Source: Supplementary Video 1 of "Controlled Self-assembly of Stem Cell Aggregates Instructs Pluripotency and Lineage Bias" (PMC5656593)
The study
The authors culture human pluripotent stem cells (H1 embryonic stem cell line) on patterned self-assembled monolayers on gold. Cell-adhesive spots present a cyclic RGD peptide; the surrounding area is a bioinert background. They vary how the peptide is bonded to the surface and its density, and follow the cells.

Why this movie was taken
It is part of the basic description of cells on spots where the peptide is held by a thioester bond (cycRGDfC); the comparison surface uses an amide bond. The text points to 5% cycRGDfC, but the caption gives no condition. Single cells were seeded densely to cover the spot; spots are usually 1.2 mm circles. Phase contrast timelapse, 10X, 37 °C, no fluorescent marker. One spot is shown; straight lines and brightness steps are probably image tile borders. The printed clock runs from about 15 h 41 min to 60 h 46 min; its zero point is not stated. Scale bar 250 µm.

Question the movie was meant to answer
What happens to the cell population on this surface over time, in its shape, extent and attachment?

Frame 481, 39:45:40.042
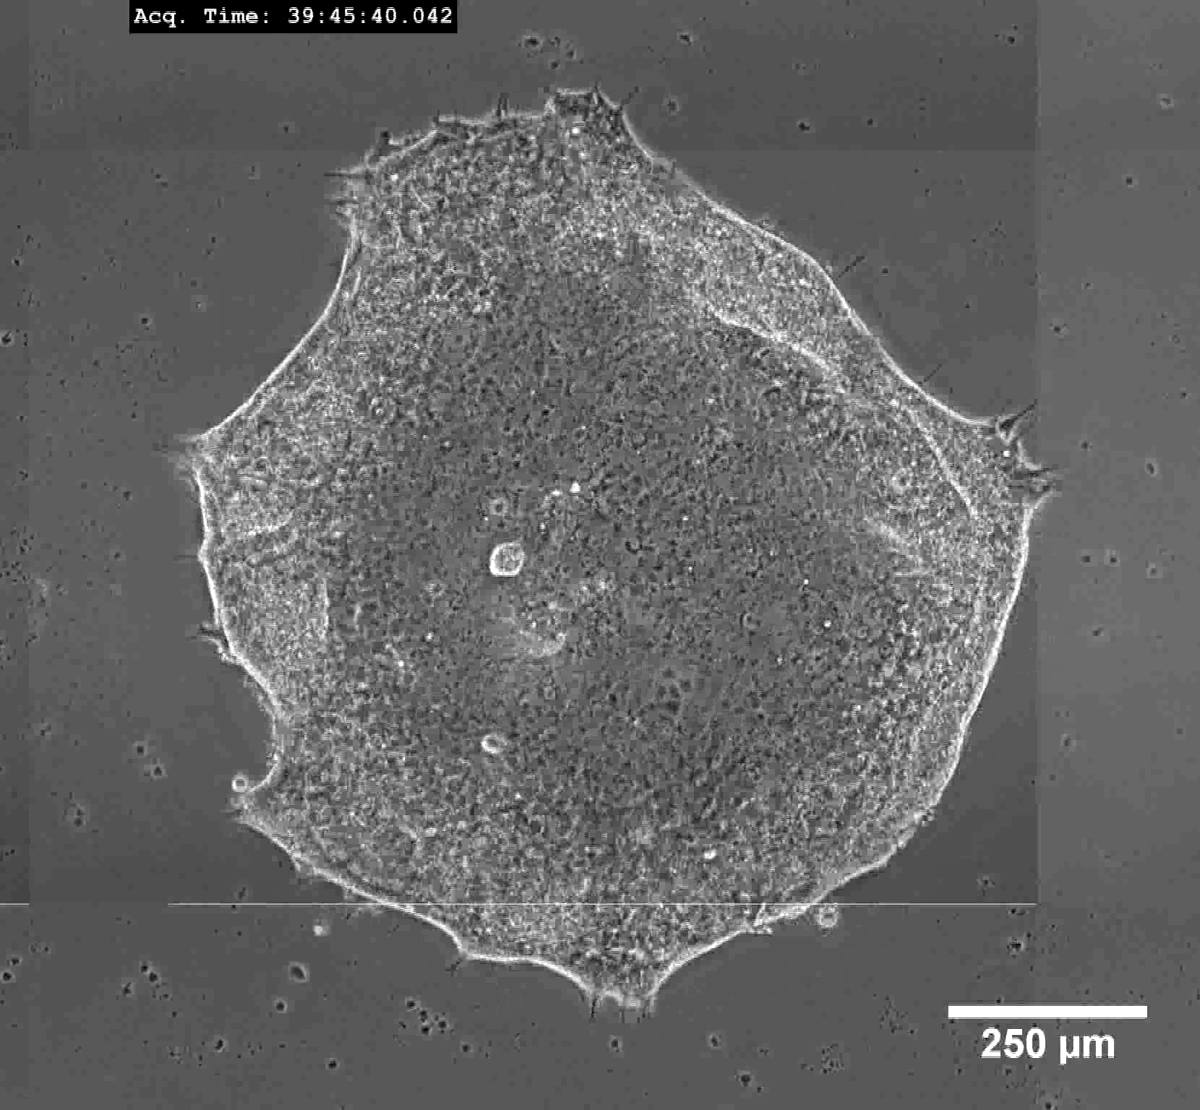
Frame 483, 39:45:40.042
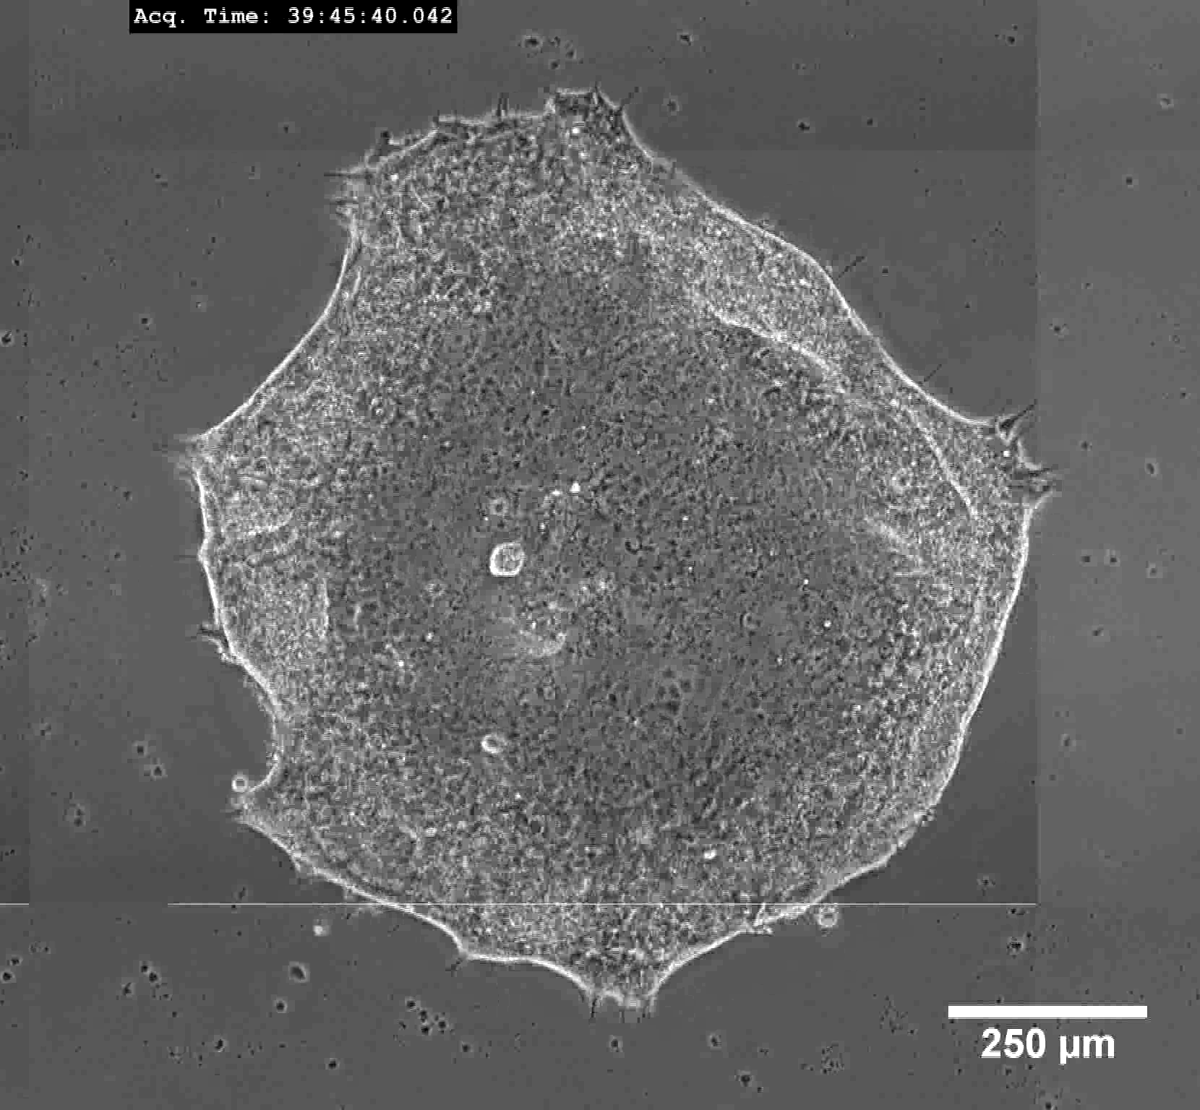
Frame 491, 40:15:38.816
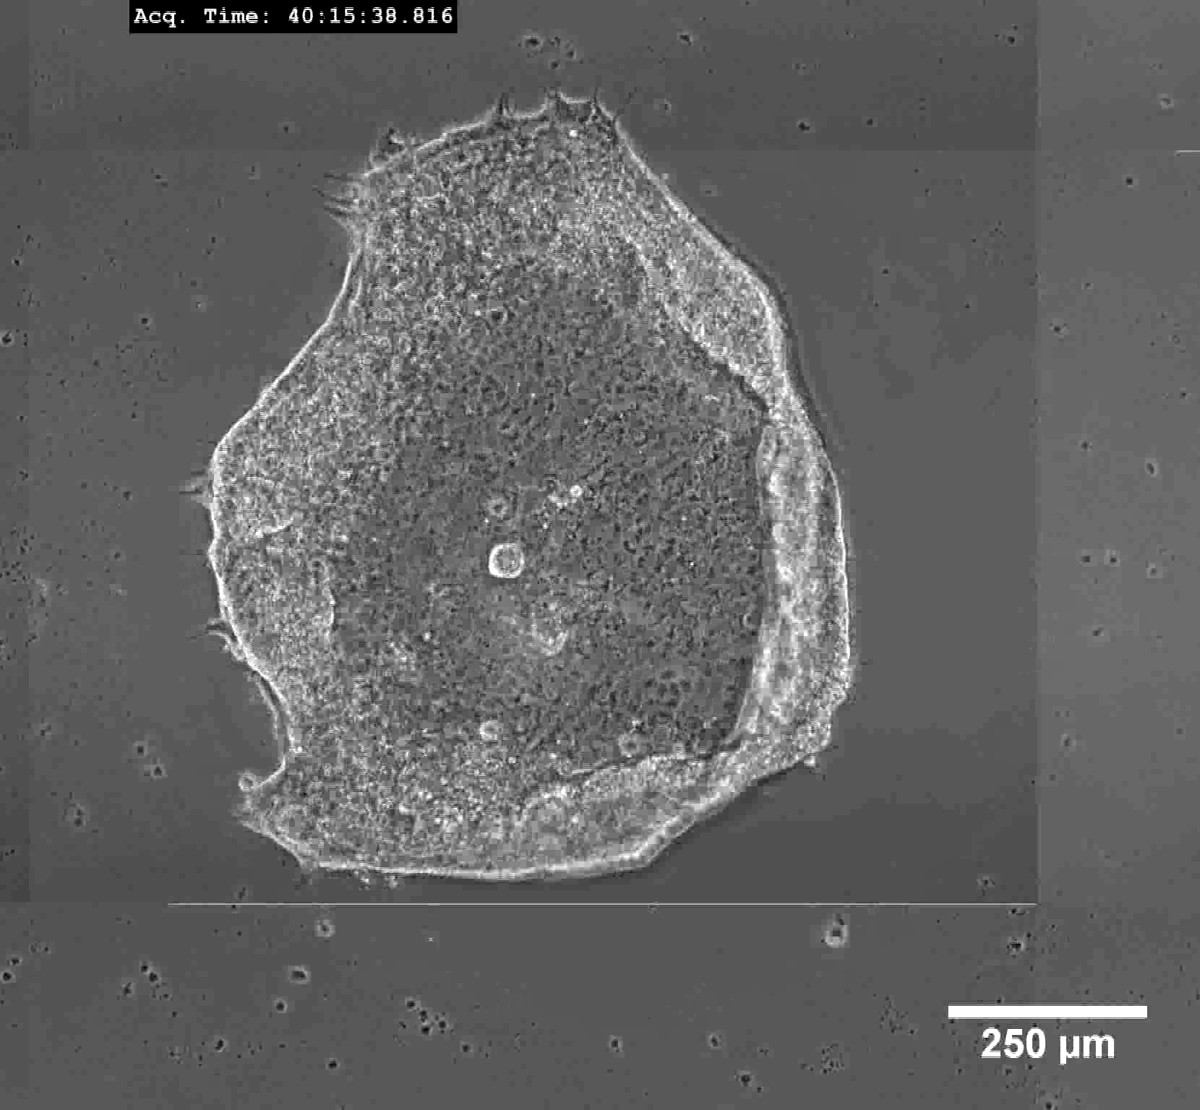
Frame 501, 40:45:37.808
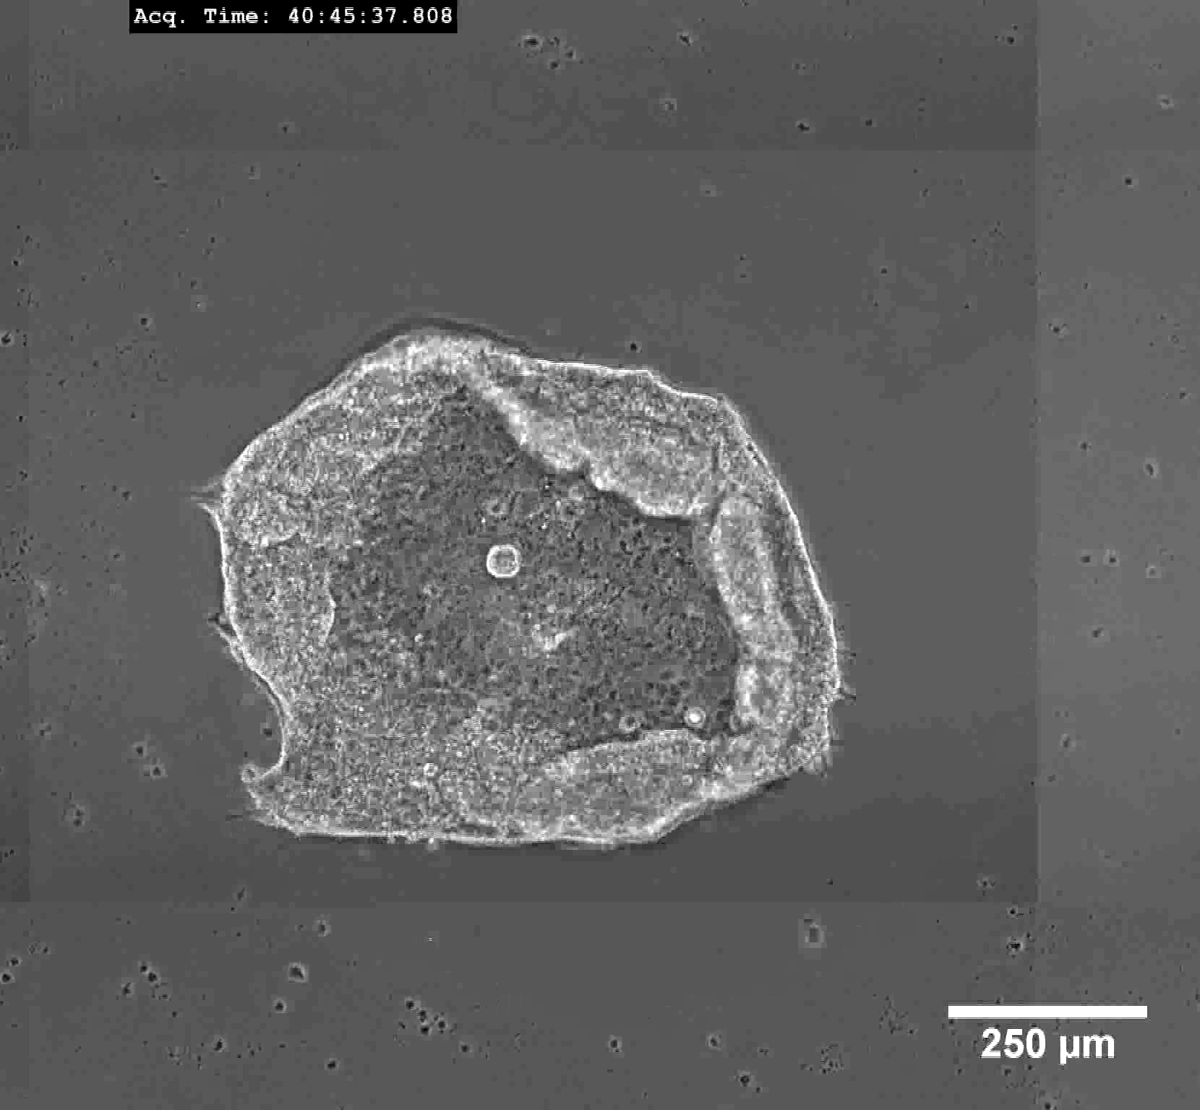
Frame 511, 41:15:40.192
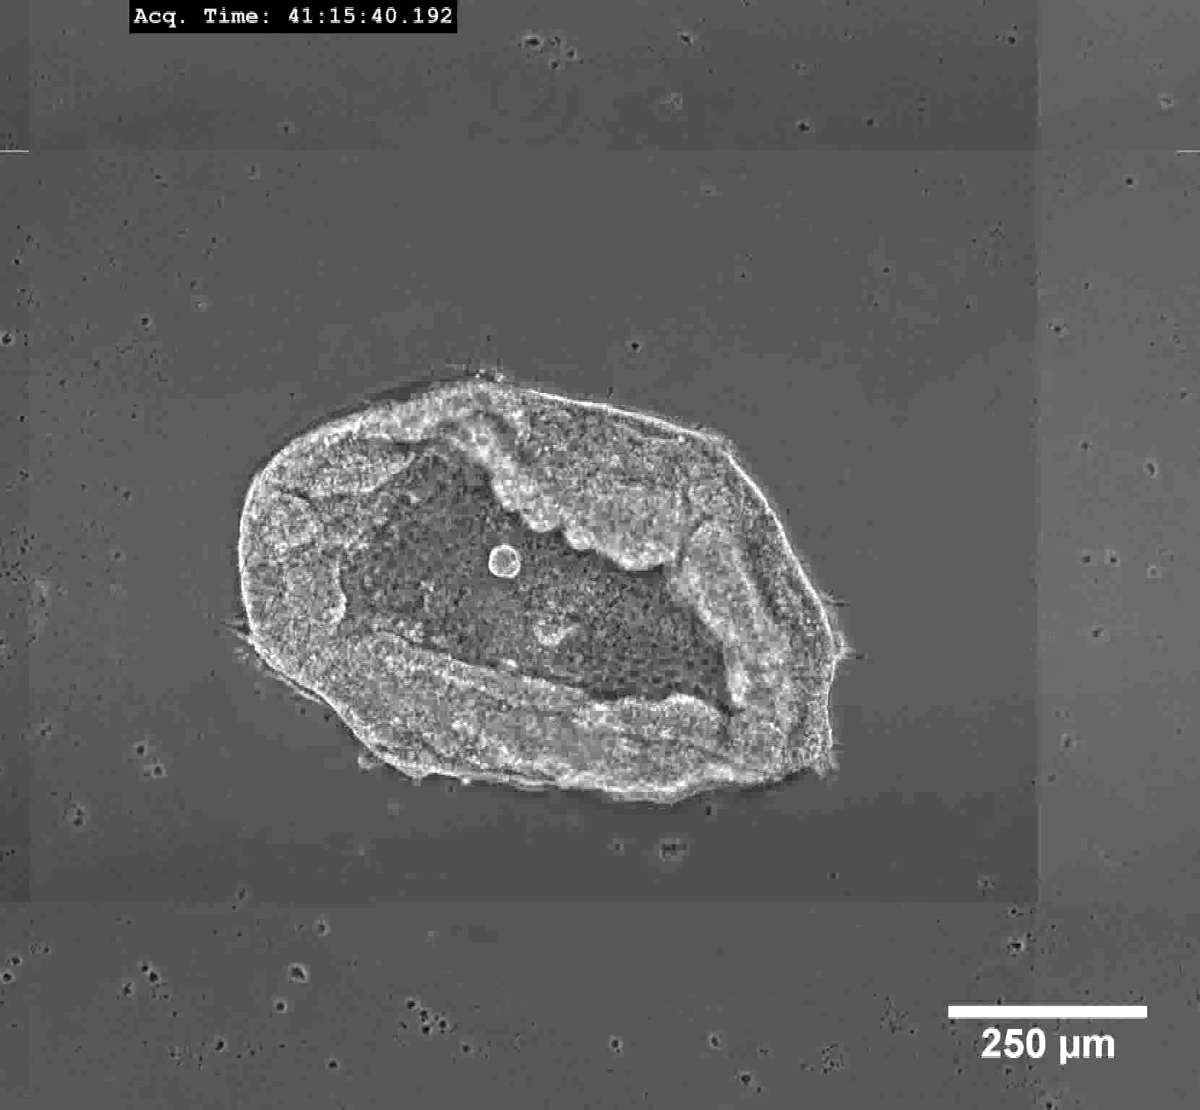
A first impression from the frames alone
Opposite flanks fail within about 1.5 h although the centre between them does not move. Seen: right and bottom corners release by 40:15, top and upper left by 40:45, lower left by 41:15, while the central body and nearby cell patterns keep their places until about 42:15. If the centre is gripped, it should screen one flank from force released on the other, so simple load transfer across the sheet does not explain the near-synchrony. Inference: either load passes around the rim, for example along a supracellular edge cable, or something shared by all anchors changed at about 40 h (peptide loss, rising contractility, a medium change or other handling). The notes treat the collapse as an anchor cascade without separating these options.

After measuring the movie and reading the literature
Cell sheet releases one side, then the other
In one film of one round sheet of human stem cells, one side let go of the surface first, release then appeared step by step along both edges to the far side over one to two hours, and the middle hardly moved; why is untested.

In one spot, one movie, a sheet of human stem cells let go from one side to the other round a centre that stayed put. Whether one stretch pulled off the next could not be tested: no anchor was cut, no force or actin was imaged, and there is no second movie.

Images come every 30 min and the background does not shift. A rounded body in the middle moves no more than 2.5 µm per step up to 41.7 h, then 36 µm in the step ending at 42.7 h. While the east edge draws in 227 µm, the tracked middle moves about a tenth of a pixel. So the first reader was right that the centre is gripped, and force passed straight across is unlikely.

The near-synchrony needs care. Thirty-one of 72 rim bins go together on the east and south by 40.18 h; release then appears next to released rim in 6 of 6 later runs, and the last 7 bins, on the west, go at 42.18 h. The west half lags by 1 h by displacement up to 100 µm, by 2 h at 150 µm, and by 0.5-2.5 h by fraction of radius. Distance from the east predicts release time at most thresholds (p about 0.01), but not at the mildest (p 0.06).

Failure began well before 40 h. Separate arcs drew in at west, northeast and northwest from 32-35 h, and area was below 95% at 35 h. That argues against a feeding or handling event; Methods describe no exchange for these arrays.

Three results count against edge-borne load transfer. Arcs that had already retracted did not go first. The east rim already looked different from the west at 20 h, and this weakly predicts the order (rho -0.48). The west crept in faster just when the east failed. A shared slow decline with a built-in east-west difference fits these as well, so I put the two readings close: 0.45 for spread along the rim, 0.40 for shared decline alone.

The paper shows this same spot in Fig. 1C, says monolayers detach at edges and involute, and plots area. In what I read it does not describe the order or the still centre. The nearest opened work is contractile tearing of smooth-muscle sheets, which starts from holes. Edge-concentrated traction in hESC colonies is known. What remains is a described example of a known kind. Many spots in one dish filmed every few minutes, plus one anchor cut, would decide it.

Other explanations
1. Shared slow change (peptide loss, or rising contraction as the ROCK inhibitor given at seeding loses effect) with a pre-existing E-W difference in adhesion or cell packing setting the order, no load transfer. For: separate arcs hours earlier on several sides; E-W texture difference already at 20 h, early arcs not leading, W creeping during E failure; amide surface does not release. Against: nothing measured here excludes it; the texture correlation (0.48) is weaker than the distance one (0.91), but the latter was fitted over the best origin. 0.40.
2. Abrupt trigger at about 40 h (feeding, handling). For: fastest loss then. Against: area loss starts ~33-35 h, no stage shift, no exchange described for the arrays. Fig. 5B gives t50 about 46 h, s.e.m. about 2.3 h read by eye, n = 6, so spots scatter by ~5-6 h s.d., though whether they shared a dish is not stated. No feeding log exists. 0.05.
3. Force passed straight through the centre. Against: centre displacement near zero while E releases. Small strain under 1-2 px would be missed. 0.05.
4. Unrelated local failures that look ordered by chance or by 30 min sampling. Against: block shuffle p about 0.01, but one spot. 0.05.
Drift and tile seams are excluded as the source.

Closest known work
Nearest: PMC10008632 (opened): smooth-muscle sheets tear off the substrate by their own contractility (slowed by blebbistatin), described as brittle fracture followed by active dewetting. Same: contractile sheet to 3D cluster. Different: starts from internal holes, not a patterned rim. Left as new here: only the description, in one spot, of contiguous rim release round a still centre.
PMC5656593 (source, opened): same spot shown, edge detachment stated; no order, no tracking.
PMC4585749 (opened): hESC colony edges carry the actomyosin and inward traction; no detachment.
PMC6398478 (opened): contraction detaches epithelia inside tubes, with adhesion loss argued not to be the origin; other geometry.
PMC4309897 (abstract only): edge cables tension tissue over non-adherent gaps.
Searches returned no report of rim-running release; that is weak evidence of absence.

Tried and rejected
Convex-hull anchor count: spoiled by horizontal tile lines in the mask, not used; replaced by angular-median radial profiles. Stage drift: zero. Patch tracking loses lock as rim folds over (null 95% NCC 0.26), so only the rounded body and patches above 0.4 were used.
Fraction-of-radius thresholds bias W late because the last gripped patch lies W of the spot centre, so absolute displacement was added; it shortened the lag to 1 h at 30-100 µm but kept the order.
The idea that early arcs seed the collapse was tested and failed (rho +0.21). A pre-existing difference was tested and could not be excluded (rho -0.48 at 20 h). The 0.85 threshold gave rho 0.62, p 0.06. The 0-of-1000 shuffle in a check became p about 0.007 with 300 shuffles (two of them counted with the +1 rule), so p is about 0.01, not below 0.001. Abrupt trigger rejected on the early area loss.

